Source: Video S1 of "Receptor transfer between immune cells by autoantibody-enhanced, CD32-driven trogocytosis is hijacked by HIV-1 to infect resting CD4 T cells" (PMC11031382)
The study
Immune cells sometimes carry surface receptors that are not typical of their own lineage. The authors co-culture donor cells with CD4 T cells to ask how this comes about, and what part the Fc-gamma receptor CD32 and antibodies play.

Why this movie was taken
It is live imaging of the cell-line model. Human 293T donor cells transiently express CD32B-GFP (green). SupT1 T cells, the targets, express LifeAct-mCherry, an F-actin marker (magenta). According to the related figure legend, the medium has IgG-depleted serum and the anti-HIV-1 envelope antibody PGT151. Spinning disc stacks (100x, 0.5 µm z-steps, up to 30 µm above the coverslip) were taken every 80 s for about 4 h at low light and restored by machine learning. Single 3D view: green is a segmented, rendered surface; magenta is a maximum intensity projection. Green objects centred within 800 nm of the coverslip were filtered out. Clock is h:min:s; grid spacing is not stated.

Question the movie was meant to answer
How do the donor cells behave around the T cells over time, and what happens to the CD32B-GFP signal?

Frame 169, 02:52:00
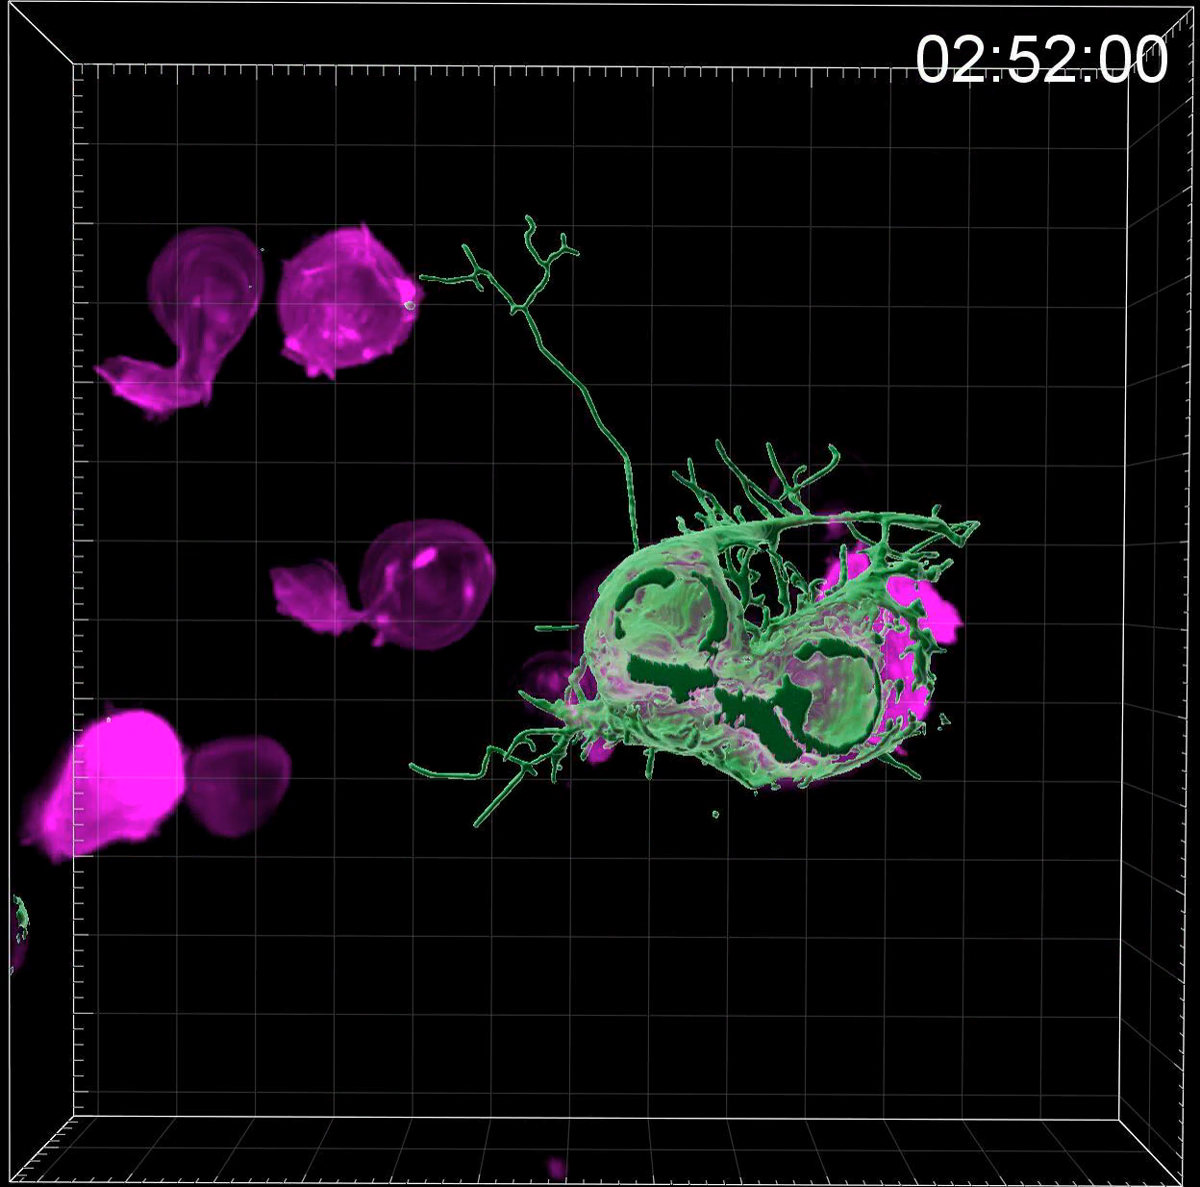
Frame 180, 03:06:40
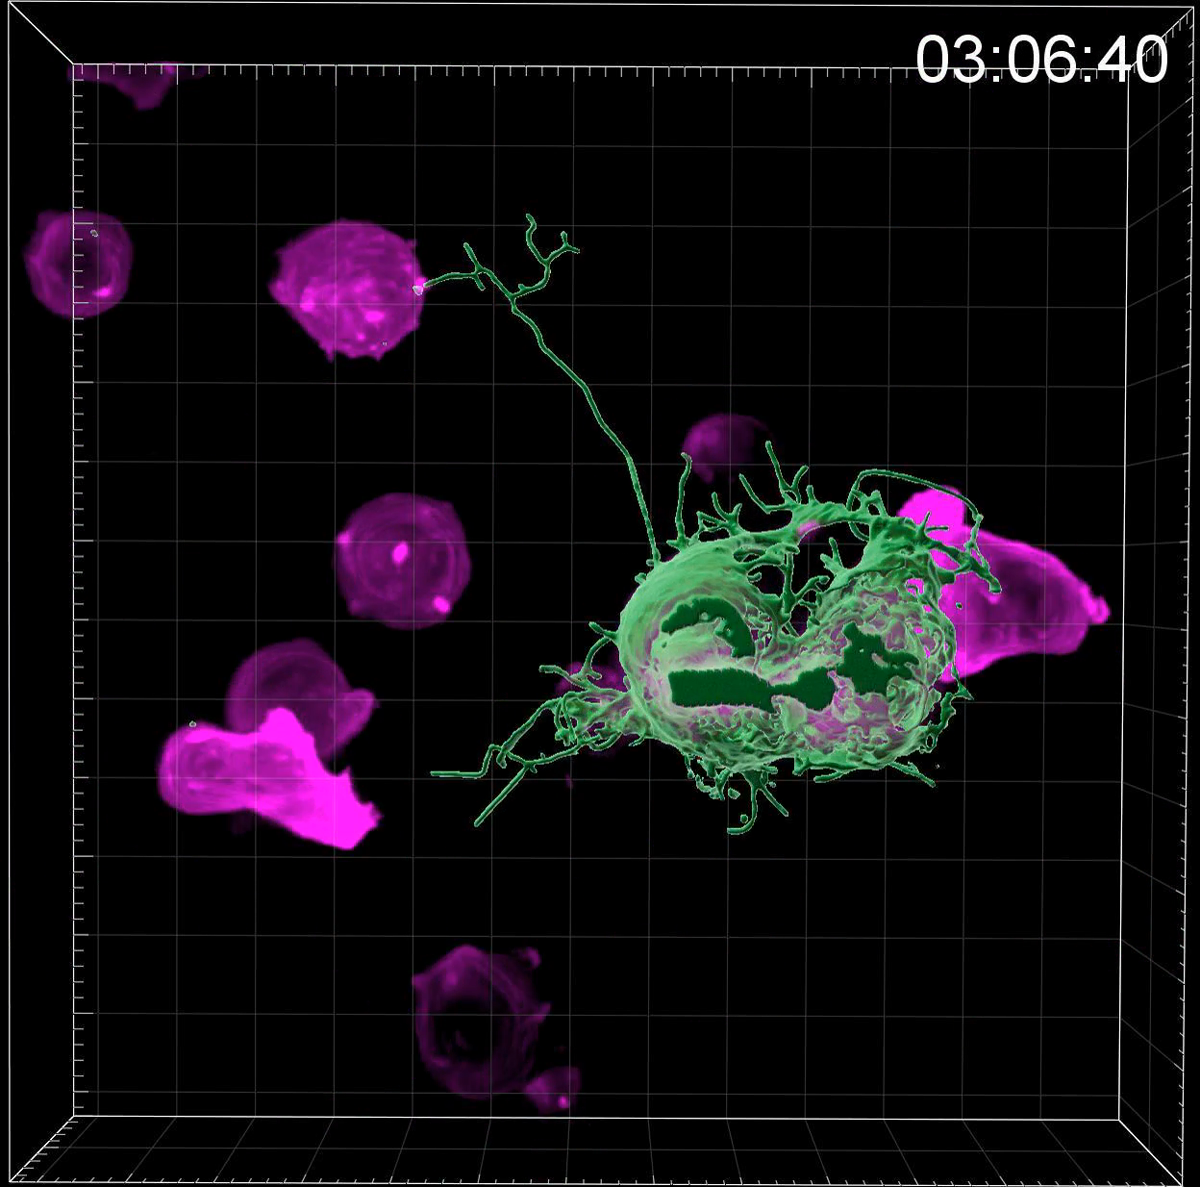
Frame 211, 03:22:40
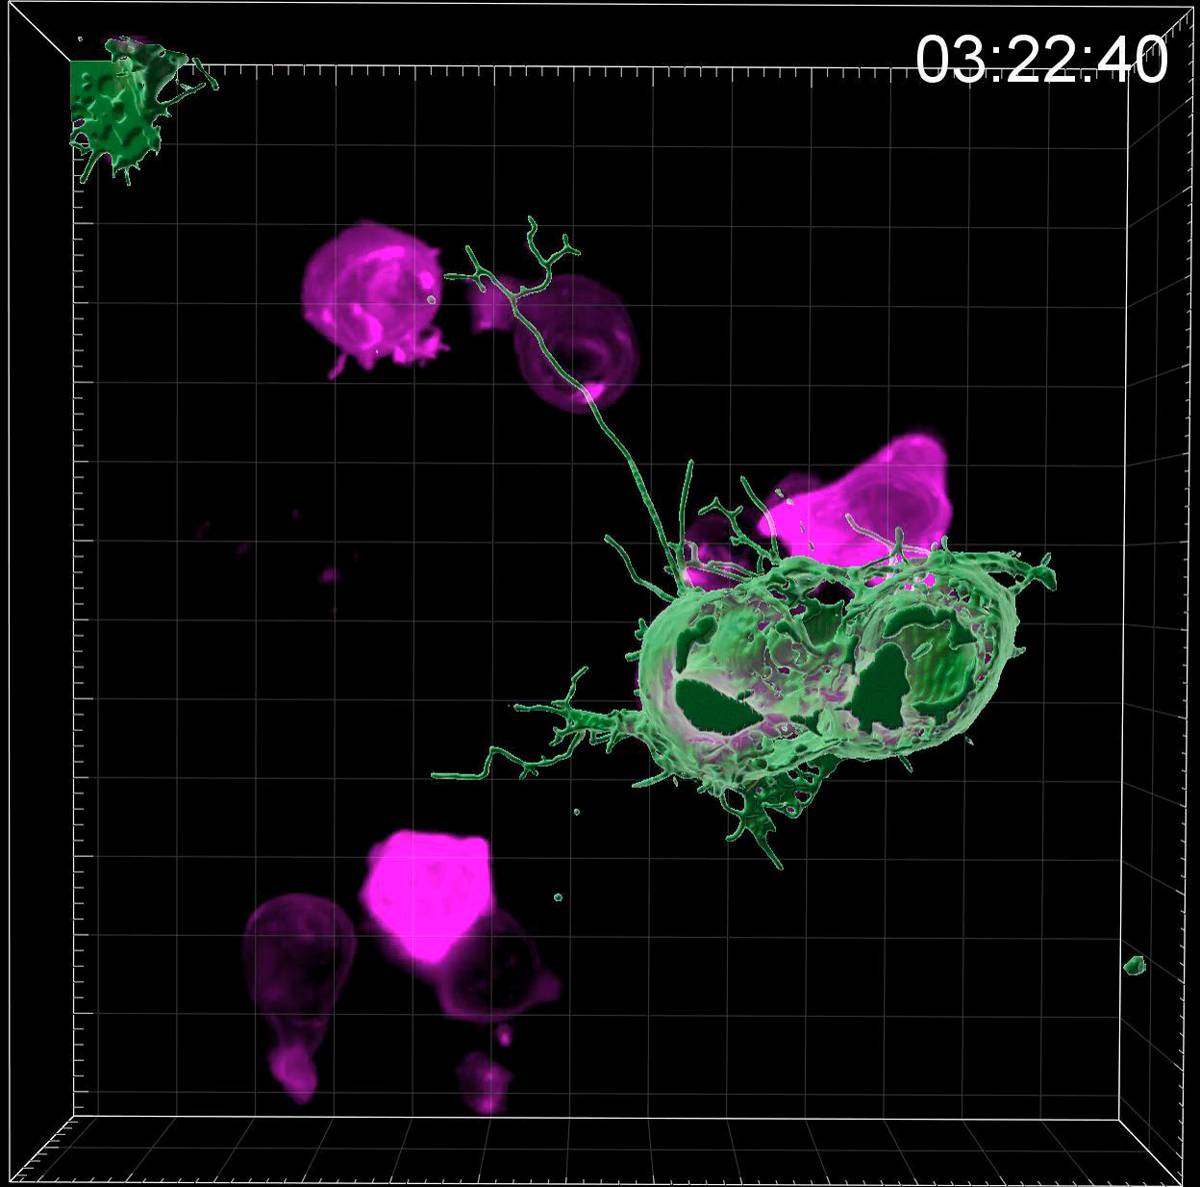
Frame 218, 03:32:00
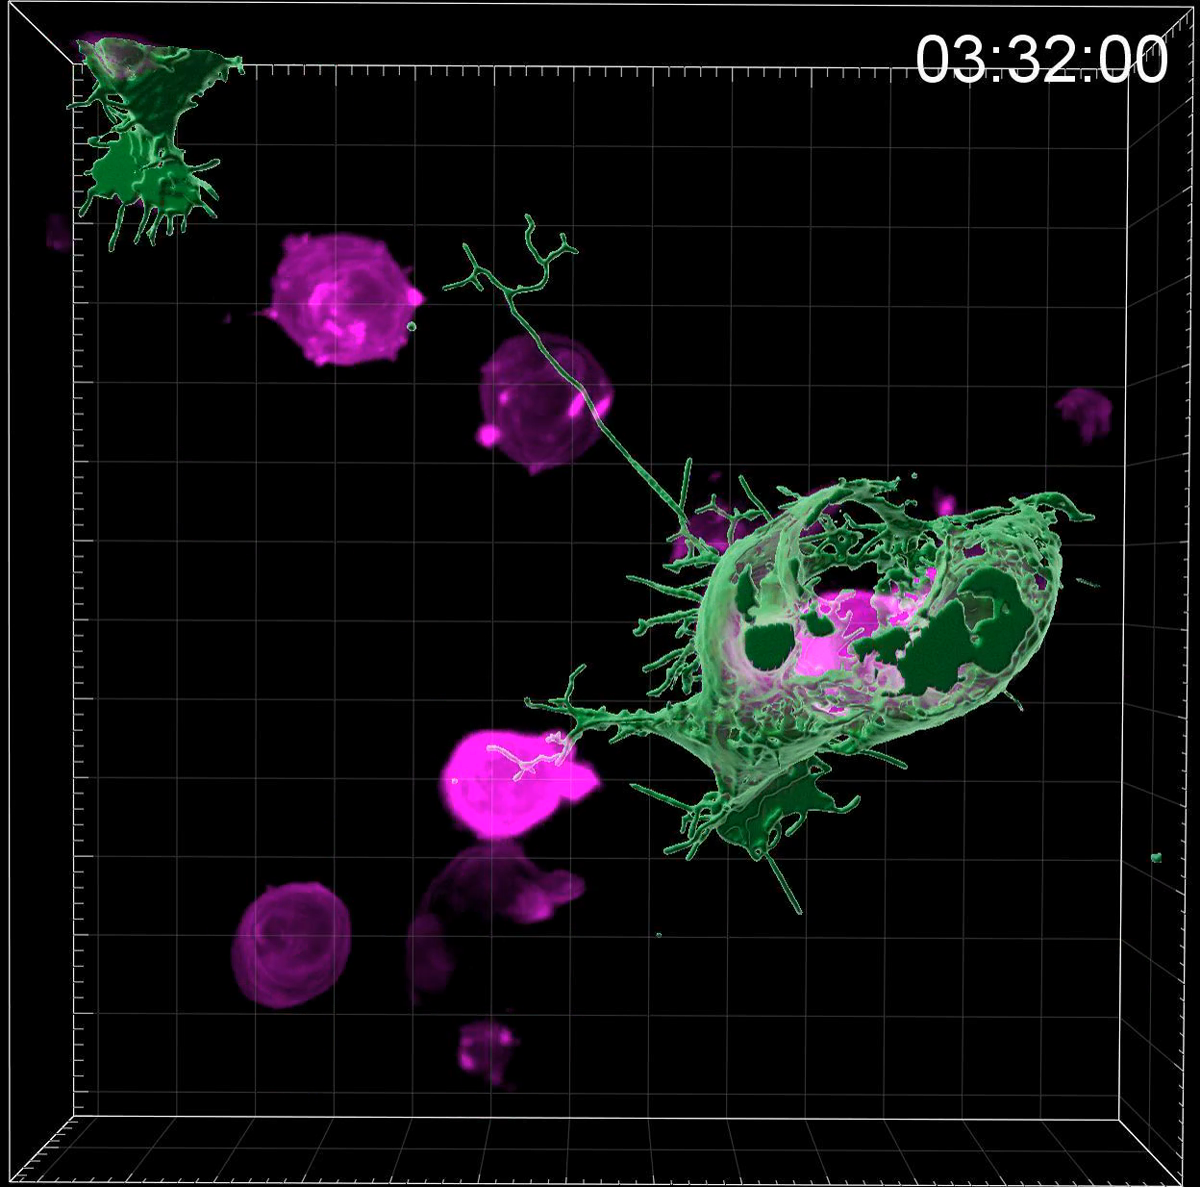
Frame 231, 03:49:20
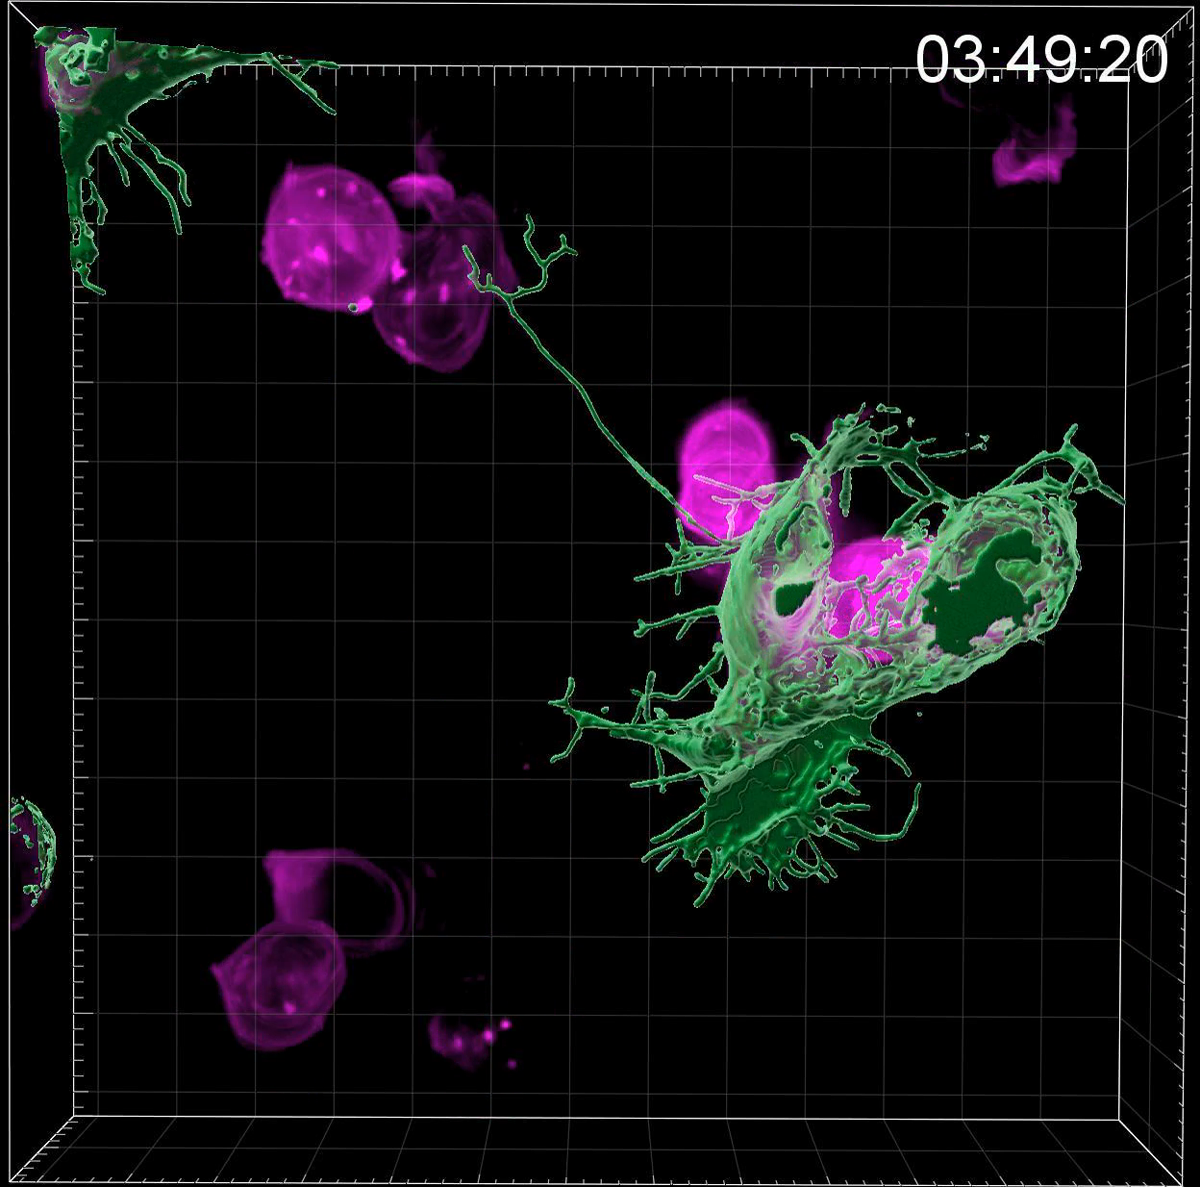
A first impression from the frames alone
Captured CD32B-GFP stays a compact speck for about 90 minutes instead of spreading into the T-cell membrane. Frames: after a gap to the thread first appears at 2:52, the receptor speck can be followed on this T cell to 4:21. It stays small while the cell shifts, and it changes side. Established: many freely mobile transmembrane proteins can disperse over a lymphocyte surface within minutes. Inference: if the donor membrane had fused with the T-cell membrane, the patch should fade. A lasting speck fits an unfused adherent fragment, receptor clustered by antibody or cytoskeleton, or an internal vesicle. These states would give the T cell very different receptor function. The rendered surface would hide dim dispersed receptor, so only the persistent part is shown.

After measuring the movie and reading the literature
Captured receptor speck stays compact on T cell
On the one T cell that could be followed, a tiny speck carrying a receptor borrowed from a donor cell stayed compact at the cell's edge for about 90 minutes and moved to the other side, but this rendered movie cannot show whether some receptor also spread out dimly or whether the piece fused with the cell.

The tests that would decide the first reader's interpretation cannot be run here: the green is a thresholded rendered surface, so neither loss of GFP from the speck nor dim receptor elsewhere on the cell can be measured, and there is no control movie. What remains is a description of one speck on one T cell.

That description holds. A donor stalk touches the T cell, and from frame 169 (2:52) a speck is separate at the contact site. It is a distinct object in 65 of 68 time points to 4:21; in the other three it is merged with or touching the stalk, and in one of the 65 its identity is ambiguous. Its rendered size is steady at a little over 1 um, and it moves about 190 degrees round the cell edge. The stalk is often within 1-2 um until about 3:17 and joined at 3:08, so feeding is possible early; from 3:37 the gap is about 10 um or more.

The evidence for the surface is mixed: in 32 of 61 measured frames the speck is at or beyond the magenta outline, in 29 it is inside, usually by 10-15 px. No consistent F-actin link was found. Of the other three transfers none could be followed for an hour; transfer 2 gives only an interrupted track over about 23 min. mmc4 is the same recording.

Cause is untested. I favour a discrete donor membrane patch, unfused (40%) or inserted but clustered (30%), and cannot choose. A shallow vesicle (15%) and partial dispersal hidden by the threshold (10%) remain.

The source paper already pictures this speck at two times 36 min apart (Figure 2G). Its unsegmented images show CD32 spots beside an even CXCR4 ring after two days (Figure S1c) and spots in Figures 4F and 5C, with surface half-lives of about a day or more. It states that patches are inserted; by my inference its permeabilisation assay would not tell that from a closed attached vesicle, although the receptor function tests argue that some is inserted.

The nearest other paper, PMC2806835, discusses captured patches with highly limited diffusion in a similar FcgammaRII-HEK design, and PMC8151334 reviews unfused fragments. What is left as new is one continuous live track. It is a correct but ordinary example, and it does not decide whether the patch fused.

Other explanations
1. Internal vesicle just beneath the membrane, about 15%. For: 29 of 61 frames inside the outline; in neutrophils, transferred CD8 largely leaves the surface by 2 h (PMC3777198). Against: stays at the rim; looks outside in 218-220, though the channels may not be simultaneous; long surface half-life.
2. Fusion with partial dispersal, leaving a remnant, about 10%. Segmentation would hide the dispersed part. Unsegmented end-point images show spots without an obvious ring, but in other cells.
3. Debris or a vesicle from elsewhere that stuck, about 5%. Against: it appears at the stalk tip; transfer needs contact.
These with the two main states total 100%.
4. Hidden feeding thread (can accompany any of these): not excluded before about 3:17, when the stalk is close and joined at 181; unlikely after 3:37.
5. Anchoring to F-actin: not supported. LifeAct rank against a rotation null is 0.70 overall, 0.17 early, 0.73 next, 0.98 in both late blocks.
6. Rendering artefact: does not explain the object; could wholly explain its constant size.

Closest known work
PMC11031382 (source, opened): same speck pictured twice, discrete CD32 patches, long surface half-life.
Nearest other: PMC2806835 (opened, passages): HEK cells carrying FcgammaRII, antibody-redirected transfer to T and B cells; its Discussion cites captured TL molecules that stay as 'plates', so 'diffusion of transferred TL is highly limited'. Differs: flow cytometry, other cargo, no live tracking.
PMC8151334 (opened, review): attached, fused and recycled models, with electron microscopy of unfused fragments on NK cells and similar morphology on CD4 T cells. This is the first reader's argument in print.
PMC3777198 (opened): surface loss within about 2 h in neutrophils, opposite direction of transfer.
PMC2065899 (opened, passages): Ras transfer; no patch-persistence passage found.
Left as new: only a continuous 89 min track of one live speck.

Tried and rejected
Automatic tracker: crashed once, then lost the speck at 180-181 and 187 and jumped at 221-223; replaced by checked coordinates. Distance outside the outline: positive values are set by the speck mask, so used only as enclosed or not. LifeAct enrichment: rank 0.78 in a first test, 0.70 with a rotation null and reversed early; dropped. Transfer 2 as a clean repeat: interrupted track; downgraded. My earlier 27 min for transfer 2 and about 65 time points were wrong; corrected. GFP loss or spread: not measurable here. mmc4 as a repeat: same recording.

